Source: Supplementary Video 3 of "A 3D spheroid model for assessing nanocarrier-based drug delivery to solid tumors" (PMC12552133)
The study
The authors set up 3D co-cultures of human pancreatic cancer cells and stromal cells in 96-well plates, describe their shape, growth and internal organization, and use them to test drugs and nanocarriers.

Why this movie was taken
It is part of the basic description of how the cultures form and grow, for different cell lines with or without added Matrigel (extracellular matrix). Here BxPC-3 cells (wild-type KRAS) are mixed with immortalized human pancreatic stellate cells (hPSC), without Matrigel and with no drug. The mixing ratio is not given for this movie; the related figure uses 5:1. Cells were seeded in an ultra-low-attachment round-bottom well and centrifuged before culture. Single panel, greyscale Incucyte live-cell images, no fluorescent marker stated; the two cell types are not distinguished by colour. The printed clock runs from 0 to 10 days (82 frames, about 3 h apart if evenly spaced). Scale bar 1 mm; field 4.34 x 3.25 mm.

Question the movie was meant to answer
How do the size, shape and surroundings of this co-culture change, if at all, over 10 days without Matrigel?

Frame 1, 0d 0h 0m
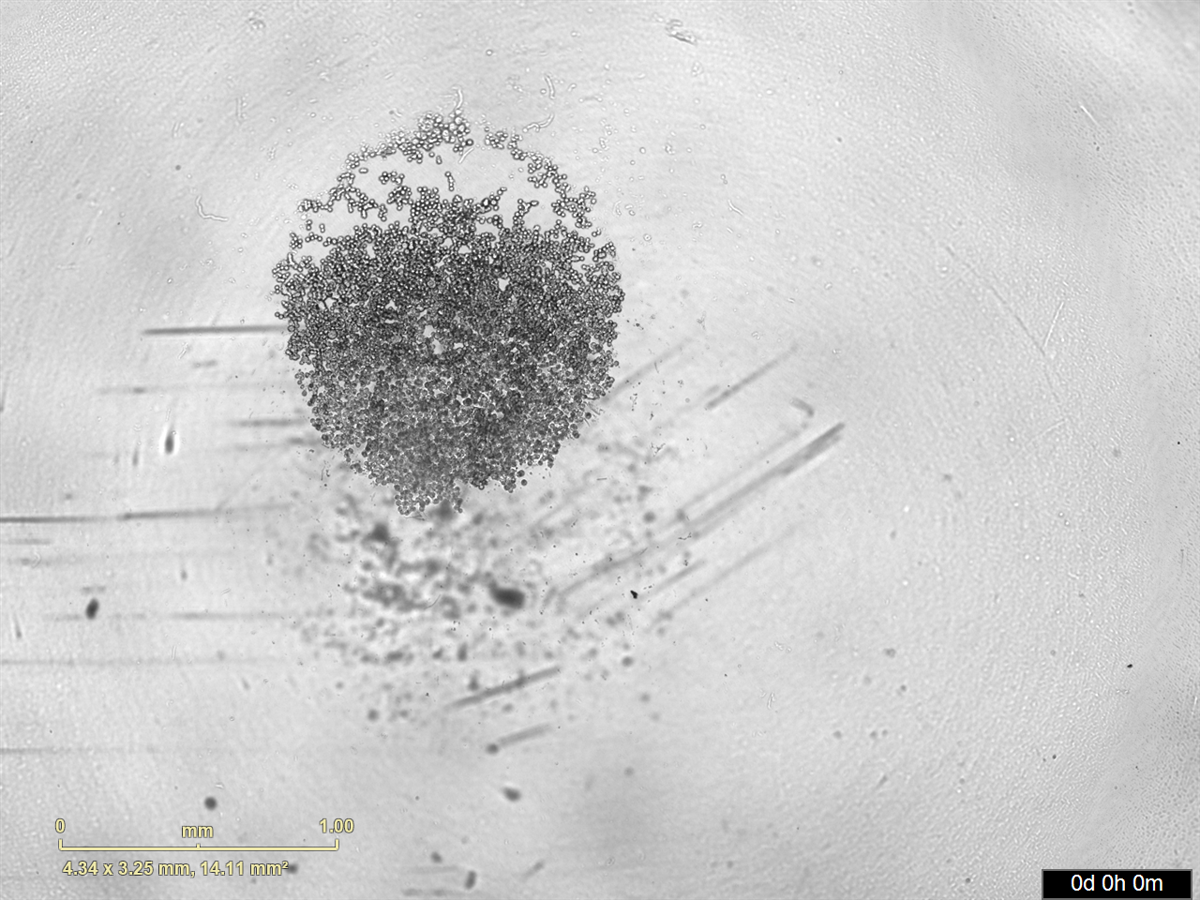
BxPC-3 pancreatic cancer cells and pancreatic stellate cells share this well as a miniature model of a tumor and its stroma. The carcinoma cells are epithelial and normally bind one another through cadherin junctions; in other cultures BxPC-3 cells carry E-cadherin at their contacts and form compact spheroids (PMC9028873). The stellate cells are fibroblast-like, and in pancreatic tumors they contract, secrete collagen and fibronectin, and exchange growth signals with the cancer cells. The ultra-low-attachment surface denies both types a substrate, so the only footing available is another cell or whatever matrix they make. With no Matrigel supplied, the movie tests whether the cells can build, compact and enlarge a spheroid by themselves over 10 days.

At this point the cells are a freshly sedimented pile and not yet a tissue. Centrifugation has gathered them into a patch about 1.2 to 1.3 mm wide, where individual rounded cells are still resolvable, with open gaps between them and loose chains and small clusters along one thinly populated side. The cells touch, but no smooth common boundary suggests that tension is yet shared across the group. The specks beside the patch are as blurred as the plate scratches, so they are probably marks on the plate and not cells. The two cell types cannot be told apart here. If adhesion and contractility engage, the patch should shrink and darken before any growth shows.

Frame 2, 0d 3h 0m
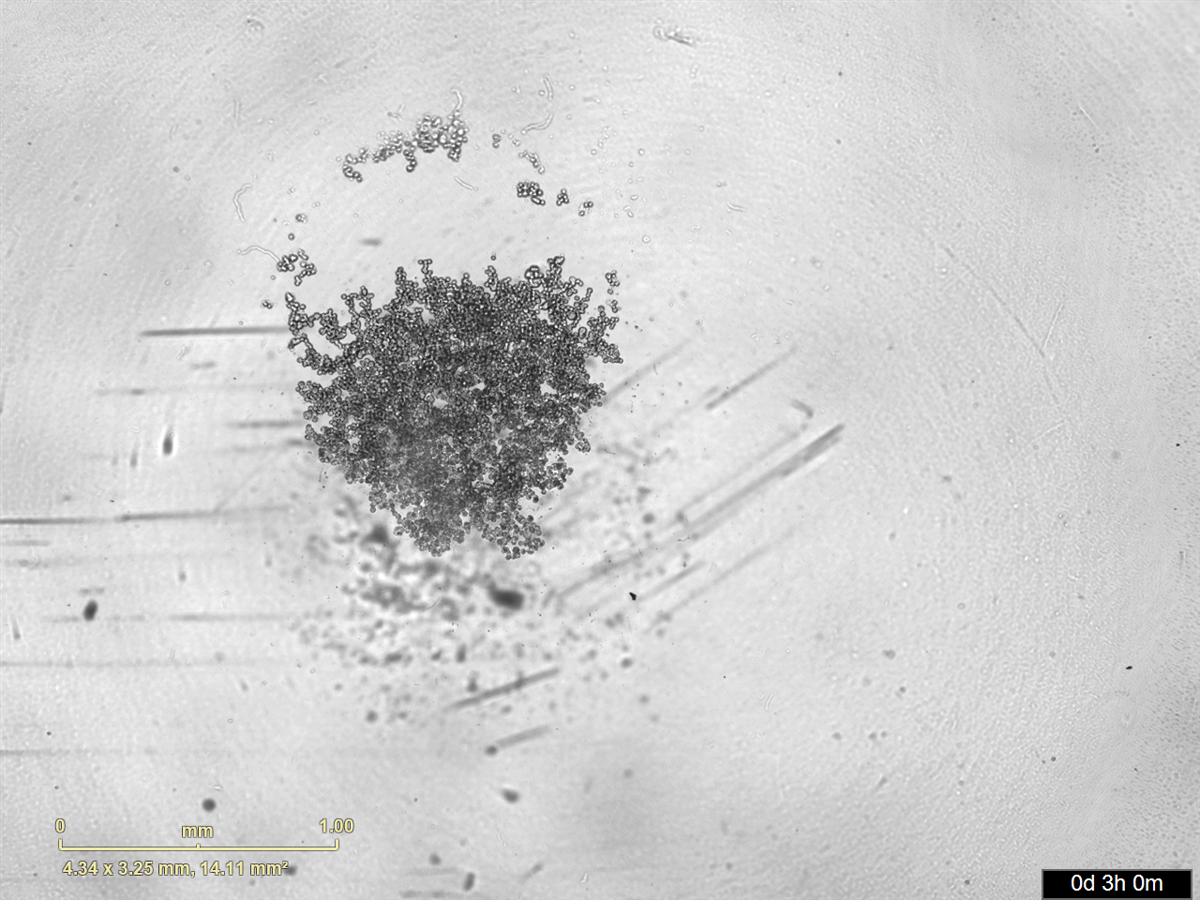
The cells are beginning to cohere, though they have not yet formed a compact tissue. In three hours the main sheet has drawn in at its sides and split into branching clumps with jagged edges and new gaps, as expected when neighbours adhere and pull locally before tension is shared across the whole group. Cadherin contacts and actomyosin are the probable agents, but neither is visible here.

Contraction is not the only movement. The sheet's far edge, opposite the sparse side, has advanced about 0.15 mm and split into two lobes, so the mass has also slid, probably settling toward the lowest point of the curved well. The thin chains on the sparse side have broken: some cells have apparently joined the main mass, while others remain stranded as small clusters. Cells are still individually rounded, and growth cannot explain a shrinking footprint.

The blurred specks stayed put as the cells moved past them, which supports reading them as marks on the plate.

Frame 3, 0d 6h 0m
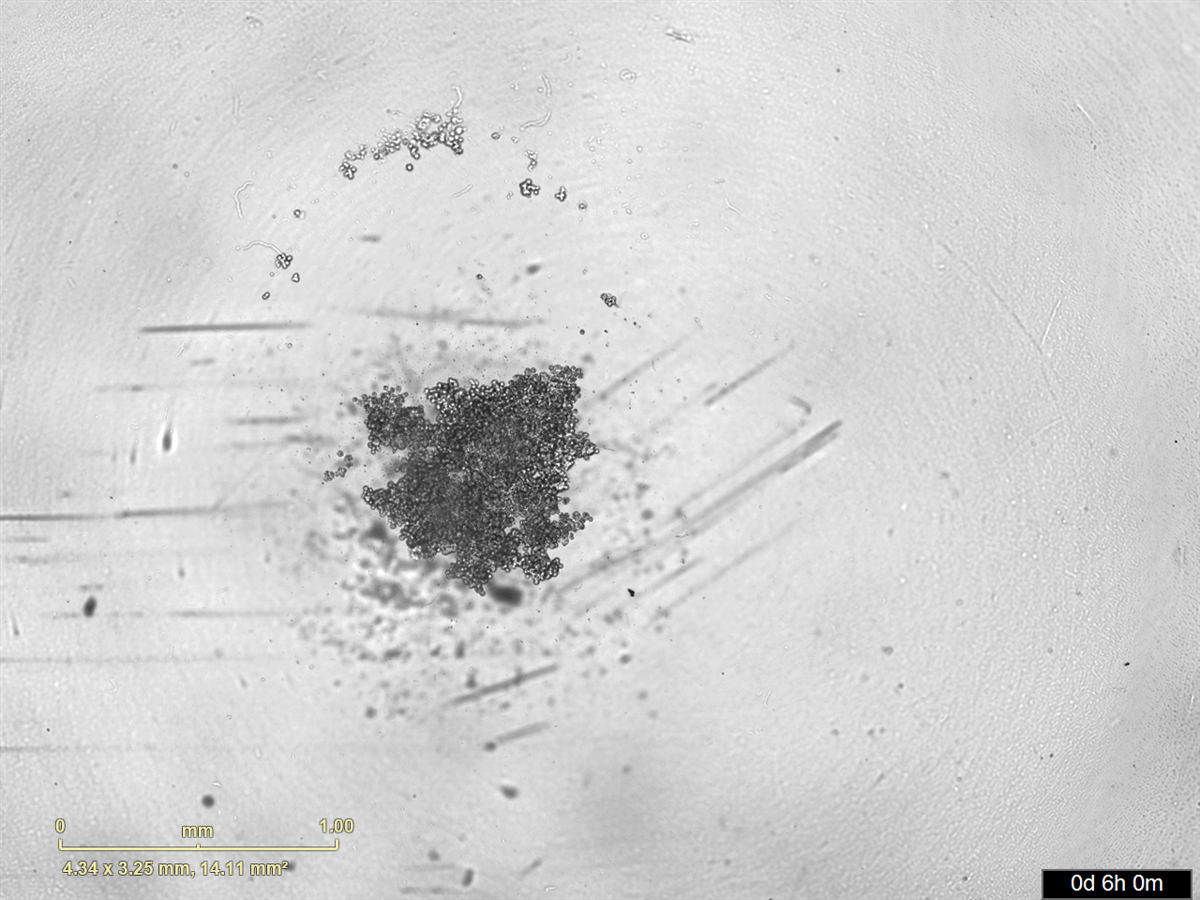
The cells now pull together as a connected aggregate and pile into a thicker mass, which at the same time slides down the curved well. In three hours its span falls from about 1.2 by 1.1 mm to 0.9 by 0.8 mm, roughly halving the footprint, while most internal gaps close and the body darkens. Cells overlapping in depth explain this better than cell loss, since no comparable number has scattered outside.

The edge facing the sparse side retreats about 0.4 mm, drawing in most of its branching chains, while the opposite edge advances about 0.15 mm. The middle of the mass therefore moves nearly 0.3 mm, about as much as the mass shortens along that line, so settling and compaction are both strong here. The larger stranded clusters barely move, so the slope alone does not carry every group of cells; being linked to the mass, or being heavy, seems to matter. Cadherin adhesion and actomyosin tension, perhaps with stellate-cell pulling, probably drive the compaction.

Tension is still uneven: one lobe hangs on by a neck, a small cluster is left behind at the former fringe, and rounded cells still roughen the border.

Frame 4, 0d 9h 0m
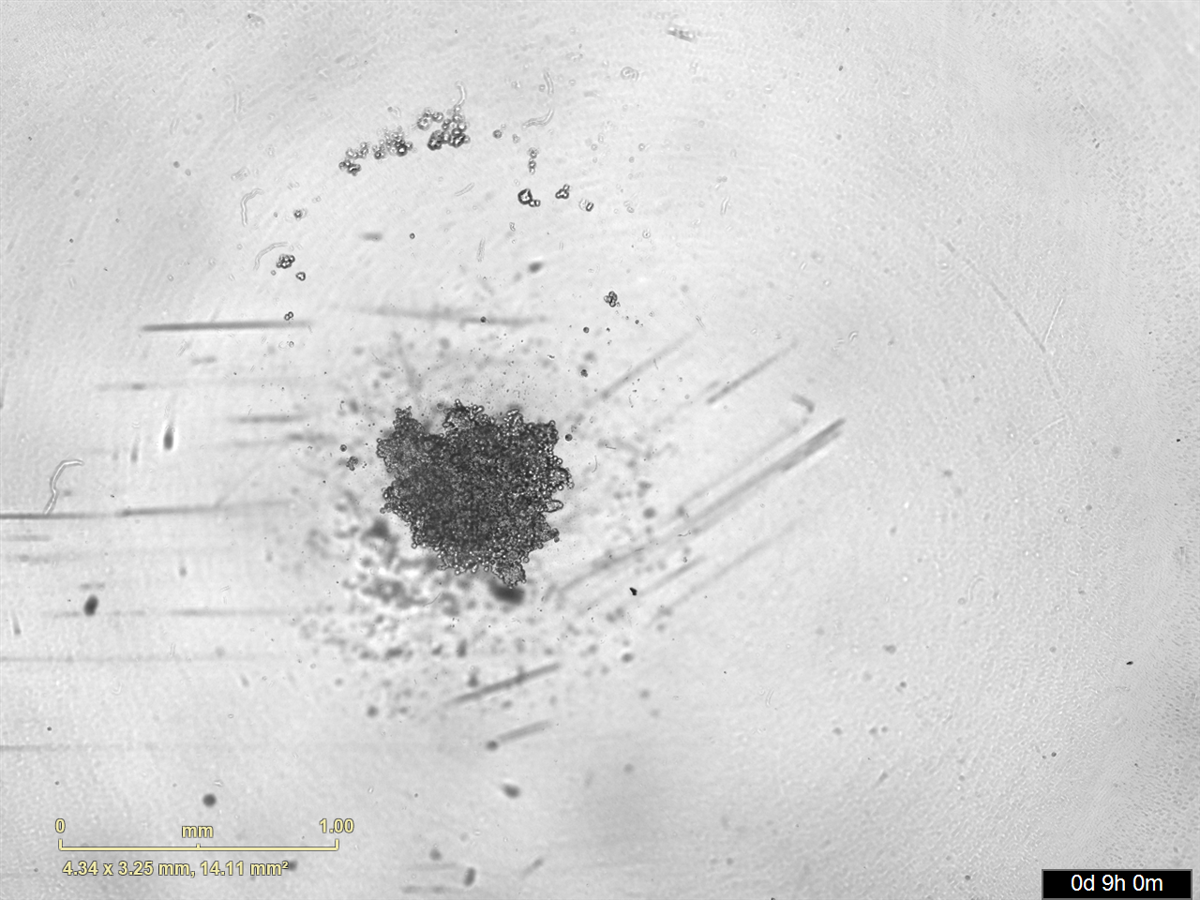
The aggregate is now pulling in as one body rather than as loosely linked lobes. Its span falls from about 0.87 by 0.82 mm to 0.69 by 0.67 mm, a footprint about a third smaller, the necked lobe has merged into the main mass with only a notch left, and the deep clefts have closed. The edge facing the stranded cells retreats about 0.13 mm and both sides by less, while the opposite edge hardly moves. That pattern is contraction from all sides plus a remaining downslope slide of about 0.06 mm, far less than in the previous three hours. Tension appears better shared, although shrinkage is slower than before.

The stranded clusters offer a useful comparison: they stay where they are, yet the largest chain breaks into tighter clumps and one small cluster gains a rounder, smoother outline. Compaction is thus a local property of touching cells, probably strengthening cadherin contacts and cortical tension, and does not require the large mass. The main border is still scalloped by rounded cells and short buds, so it has no continuous smooth surface yet.

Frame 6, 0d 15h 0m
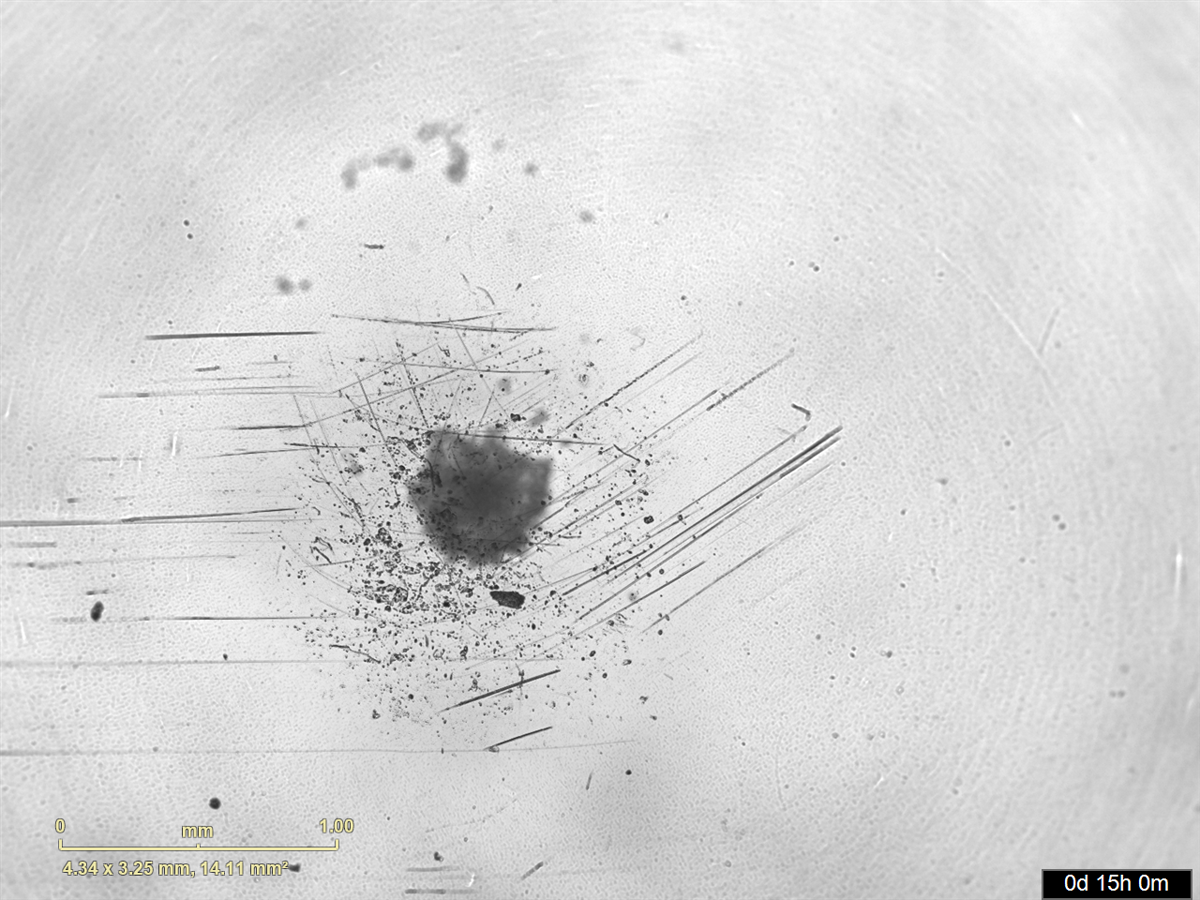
The aggregate is still compacting, now pulling inward from every side. Its span falls from about 0.69 by 0.67 mm to 0.52 by 0.49 mm, most of it before 12 h, and even the edge that hardly moved earlier retreats. Cells probably exchange free surface for neighbour contacts as cadherin junctions spread and actomyosin tightens them. The slowdown would fit growing resistance from packed cells. The darker centre suggests a thickening, domed body, and remaining angular corners show that tension has not yet fully rounded it. By 12 h the largest buds had shortened but single cells still roughened the border; the later softness is largely focus moving to the plate, so it is not evidence of a sealed surface.

The large stranded chain stays put, but a few small clusters apparently approach the mass without visible links, so settling down the slope probably continues to deliver cells while the main body itself has almost stopped sliding. The specks sharpen together with plate scratches, supporting their reading as plate marks rather than cells.

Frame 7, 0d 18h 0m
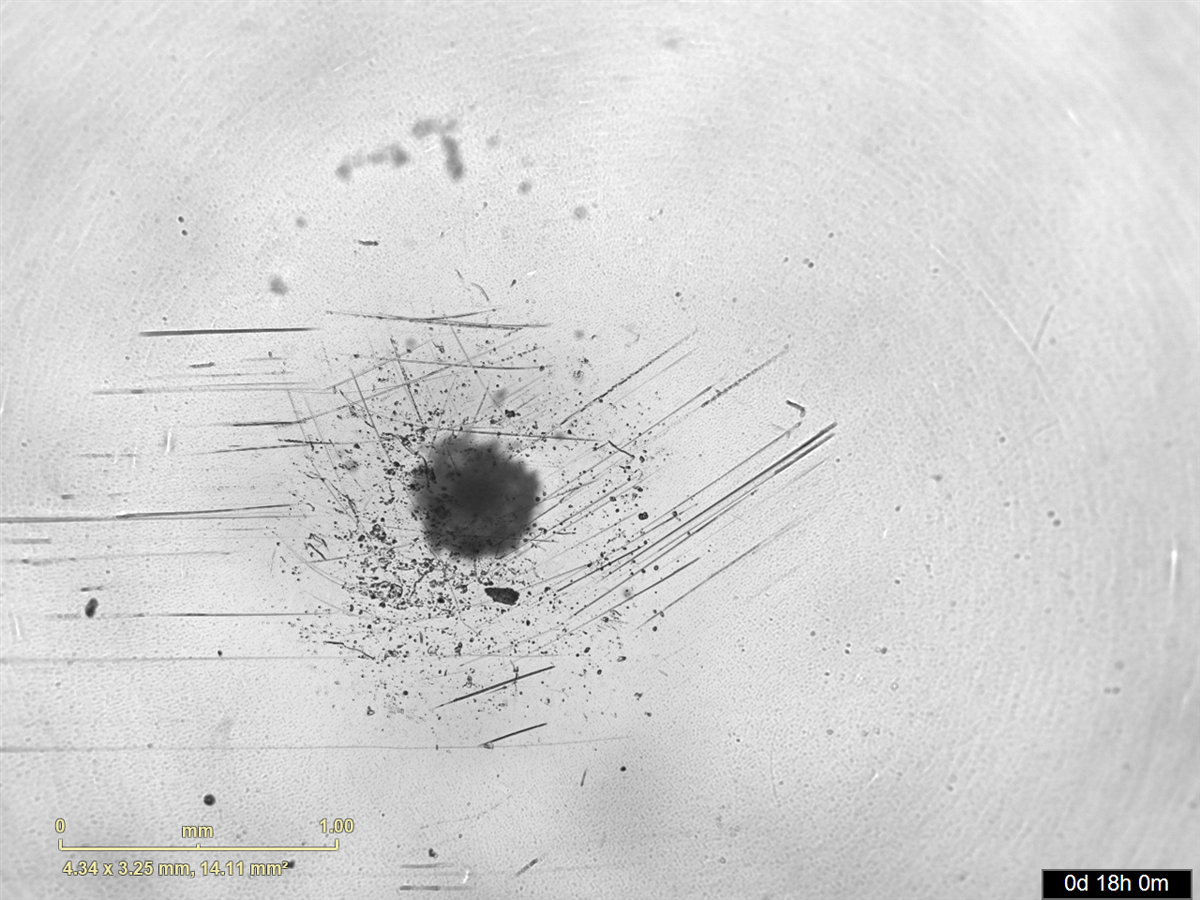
The aggregate is rounding up as it compacts, as expected once tension is shared around its whole edge. Its span falls from about 0.51 by 0.50 mm to 0.46 by 0.46 mm, roughly a 15 to 20% smaller footprint. After allowing for a slight shift of the image, all sides retreat by similar, small amounts. The projecting corner has been drawn in, and the body is darker and more even, as if cells are stacking more deeply. Spreading cadherin contacts and actomyosin tension would explain this, though neither is visible. The border remains scalloped, so surface cells are not fully flattened into a smooth rind.

A small cluster beside the mass is no longer separate and has probably fused with it; another has moved about 0.05 mm closer, consistent with sliding downslope. Farther out, a pair of clusters has become one compact clump, while the large chain stays put. These additions are too small to offset compaction, and net growth is not yet evident.

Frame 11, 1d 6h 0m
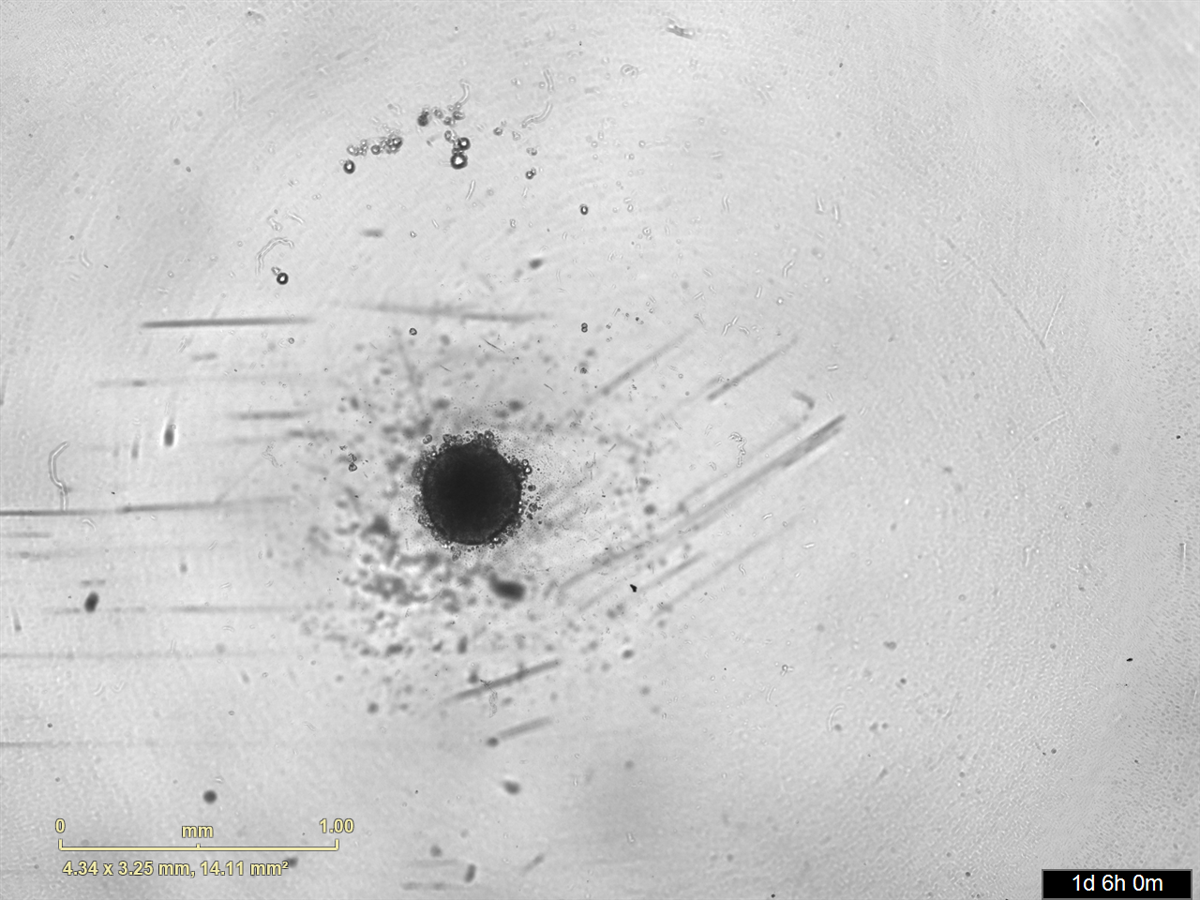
The aggregate has become a compact, nearly round spheroid with loosely held cells outside it. Compaction has slowed: the outline shrinks from about 0.46 mm to roughly 0.40 mm by 1d 3h, with corners jutting out and being drawn in. Focus then moves up to the cells, revealing a smooth-edged core about 0.36 mm wide, so the last drop is partly sharper optics. The earlier scalloped outlines probably included this fringe and overstated the compact body.

A smooth edge fits cells sharing cortical tension and junctions, probably cadherin-based. The rounded fringe cells, most abundant toward the stranded clusters and along one flank, may be late arrivals, weakly adhesive cells or dying cells being excluded; their type is unknown. A small cluster just outside vanished by 21 h, probably by joining that edge.

The stranded chain resolves into small, rounded clumps and single cells, further evidence of local compaction. The dark core indicates thickness and density, not necrosis, and net growth is still not visible.

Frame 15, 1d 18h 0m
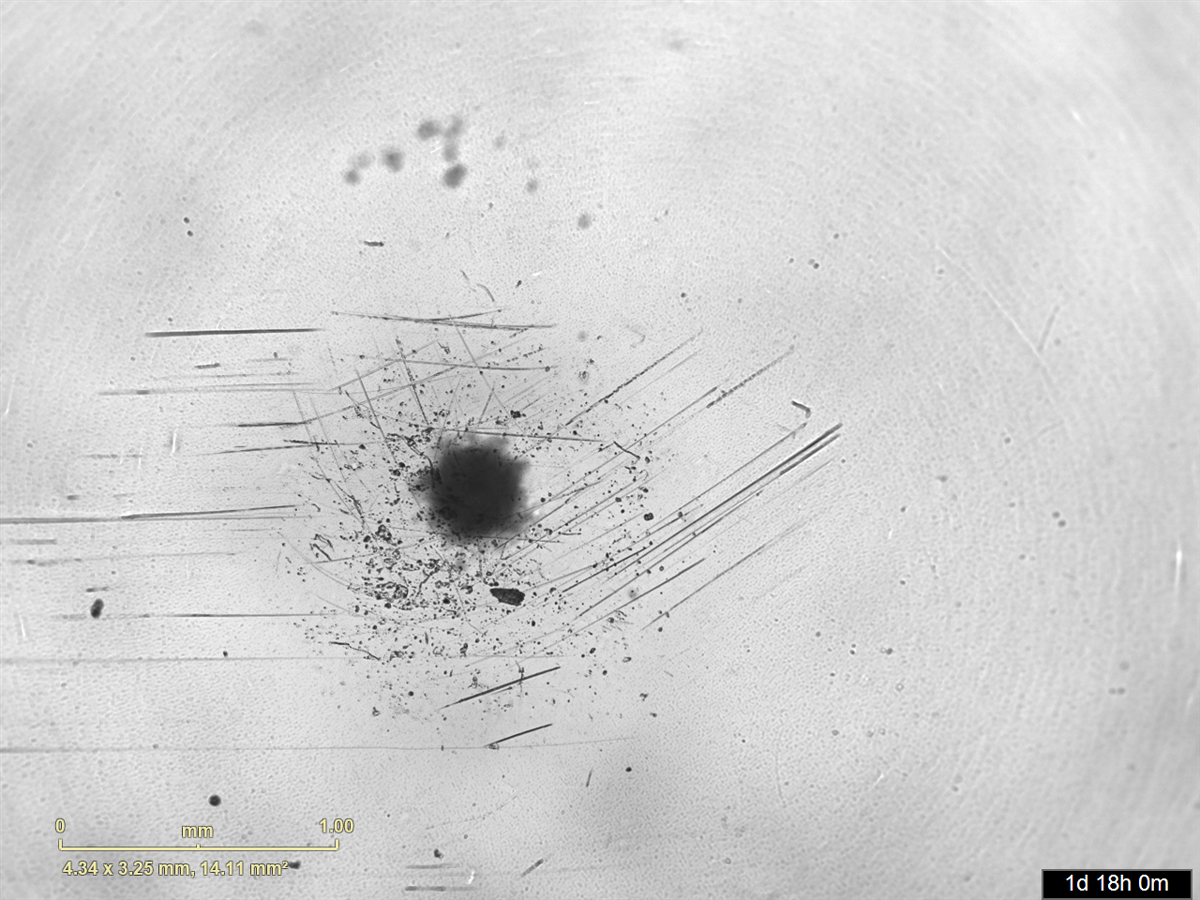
The spheroid is still compacting, more slowly than on the first day, while loosely held cells at its edge rearrange. Focus has dropped back to the plate, so its blurred outline should not be compared with the sharp 0.36 mm core at 1d 6h. Views at this same focus can be compared with each other, and across them the dark body narrows by roughly 8 to 9% between 1d 9h and 1d 18h. Continued tightening of cell contacts is the likely cause, probably through cadherin junctions and cortical tension; shedding of surface cells could contribute. The renewed roughness is mostly the blurred cell fringe, not a loss of surface cohesion.

Small buds on the outline shift, and one flank ends with a more distinct projection, suggesting that the fringe cells have not been fully incorporated. The stranded clusters stay put, but one isolated rounded cell or clump is lost from its place between 1d 15h and 1d 18h. It may have slid to the spheroid or drifted away; no contact is seen. Any proliferation has not yet produced measurable enlargement, and division or death cannot be resolved here.

